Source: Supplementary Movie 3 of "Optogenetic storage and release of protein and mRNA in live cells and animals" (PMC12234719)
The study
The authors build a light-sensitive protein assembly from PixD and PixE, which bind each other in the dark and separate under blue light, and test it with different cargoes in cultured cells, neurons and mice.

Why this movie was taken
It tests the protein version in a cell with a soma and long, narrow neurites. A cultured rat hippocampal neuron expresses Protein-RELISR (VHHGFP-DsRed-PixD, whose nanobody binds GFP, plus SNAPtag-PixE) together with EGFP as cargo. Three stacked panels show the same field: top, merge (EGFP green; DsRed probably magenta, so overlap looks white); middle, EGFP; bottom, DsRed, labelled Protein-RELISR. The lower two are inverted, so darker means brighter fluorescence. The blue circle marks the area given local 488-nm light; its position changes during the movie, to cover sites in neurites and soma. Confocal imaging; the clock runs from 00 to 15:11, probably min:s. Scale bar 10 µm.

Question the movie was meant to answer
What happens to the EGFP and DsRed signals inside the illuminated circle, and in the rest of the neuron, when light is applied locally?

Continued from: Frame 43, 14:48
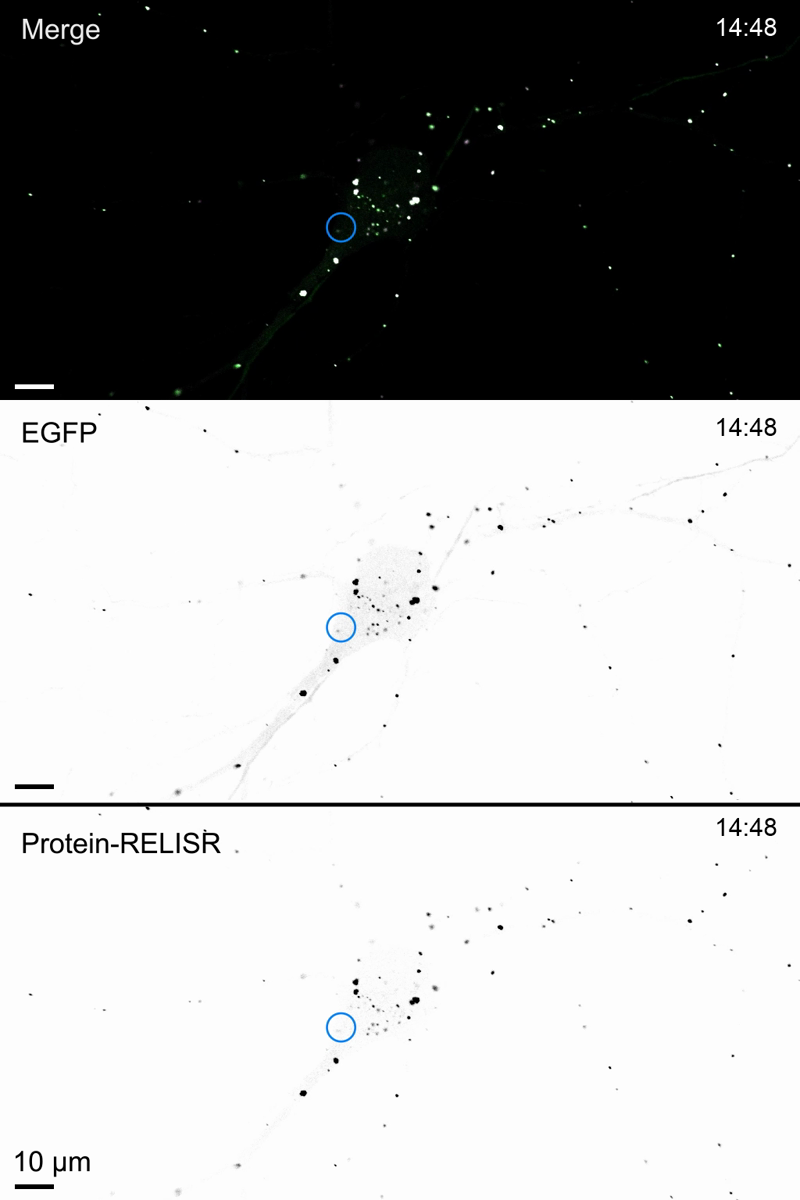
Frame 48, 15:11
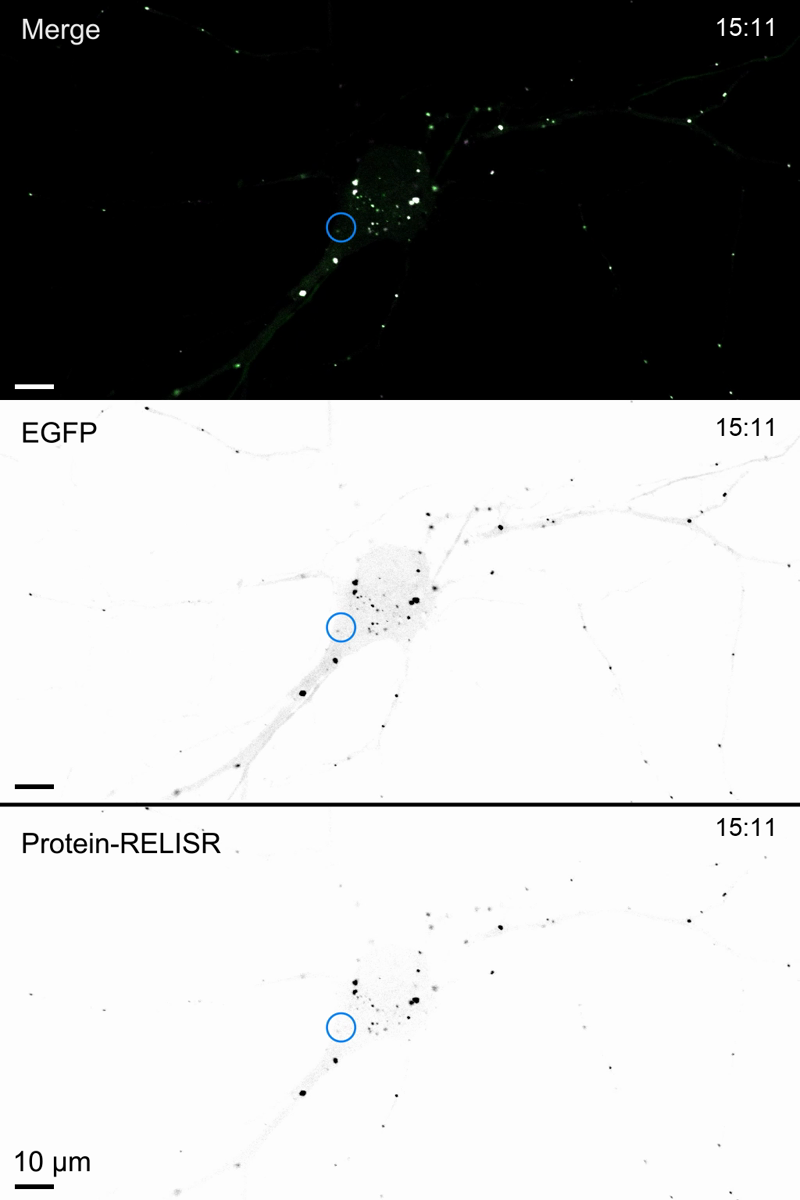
The neuron now shows more dilute EGFP nearly everywhere, including neurites far from the circle. Over 23 seconds dilute EGFP rises by about 40% in the puncta-rich soma and in a distant branch, while small neurite puncta weaken, typically by about a third in DsRed and a sixth in EGFP; the one at the far soma edge also fades. DsRed becomes faintly visible in the long neurite opposite and in several other branches, and its haze in the thick process strengthens.

Diffusion from the soma is probably too slow to reach those distant branches so quickly, so the extra EGFP likely comes from nearby stores. Small condensates may be partly dissolving across the cell, perhaps because light used to image EGFP also activates PixD, or because light reached the whole field. Many puncta also look broader, so a focus shift may contribute, but it does not easily explain dilute signal rising in soma and neurites alike. The largest condensates persist, with little or no loss.

The lit site stays open and its speck has not grown, weakening the regrowth suggested at 14:48. Full emptying remains local, but the wider release may no longer be.

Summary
The neuron stores EGFP in condensates built by PixD–PixE binding in the dark, with the nanobody on DsRed-PixD holding the cargo. Blue light sensed by PixD should loosen PixE and dissolve the assembly. At 00, EGFP and DsRed shared most puncta, which were large in the soma and thick process and small along neurites, over a faint dilute EGFP pool. By 05:59 the lit neurite had lost its punctum in both channels and dilute EGFP in the shaft had about doubled; it was already thinning at 06:24 and was back near its starting level by 12:08, with no punctum returning. The second target, a large condensate at the soma edge, was intact at 12:08, nearly empty at 12:37 and emptier still at 13:08. EGFP and DsRed rose together, first and most in the base of the thick process, then evened out through the soma. The nearest neighbour, about 8 µm away, lost about a third of its size. The site stayed open to 15:11. In the last 23 seconds, dilute EGFP and DsRed also rose in distant neurites and many small puncta weakened, probably a wider partial release, while the largest unlit condensates persisted.

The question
Inside the circle, condensed EGFP and DsRed both disappear, at a neurite site (00 to 05:59) and at the soma edge (12:08 to 12:37). EGFP then appears diffusely, along the neurite shaft or through the soma and thick process, with a weaker DsRed haze at the soma and a very faint DsRed smear at the neurite. Other large condensates and most neurite puncta persist through 14:48, so release is local at first, apart from partial loss from one close neighbour; at 15:11 it may no longer be. The movie answers clearly for loss of the lit condensates, but only partly for confinement: it holds nine separate images, light timing is not shown, the neurite release falls in a six-minute gap, and one neuron with two sites is shown.

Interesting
First, small puncta weaken across the cell at 15:11, more in DsRed than in EGFP, while large condensates persist. Imaging light, or light over the whole field, may activate some PixD, and small assemblies may dissolve more readily; a focus shift could contribute. I am moderately sure of the change, less of its cause. Unlit z-stacks at several 488-nm doses, with puncta grouped by size, would test it.

Second, after the soma release EGFP and DsRed rise in similar proportion in the puncta-rich cytoplasm and in a rounded, puncta-free region that may be the nucleus, and both rise less in that region. Much of the EGFP probably travels with DsRed-PixD, and a free EGFP pool was probably there before. The display cuts off weak signal, so I am unsure; a nuclear stain, two-colour correlation spectroscopy and calibrated intensities would help.

Third, neither lit site clearly rebuilds its store: over about nine minutes in the neurite, two and a half at the soma. Freed protein may become too dilute to condense or join other stores, or light may still hold PixD activated. A HeLa cell of the same study also rebuilt little in an hour after blue light, so lasting light is not required. Absence of regrowth is fairly certain, its cause is not. Logged light-off times, far-red SNAP-tag imaging of PixE and photoconvertible cargo would distinguish these.

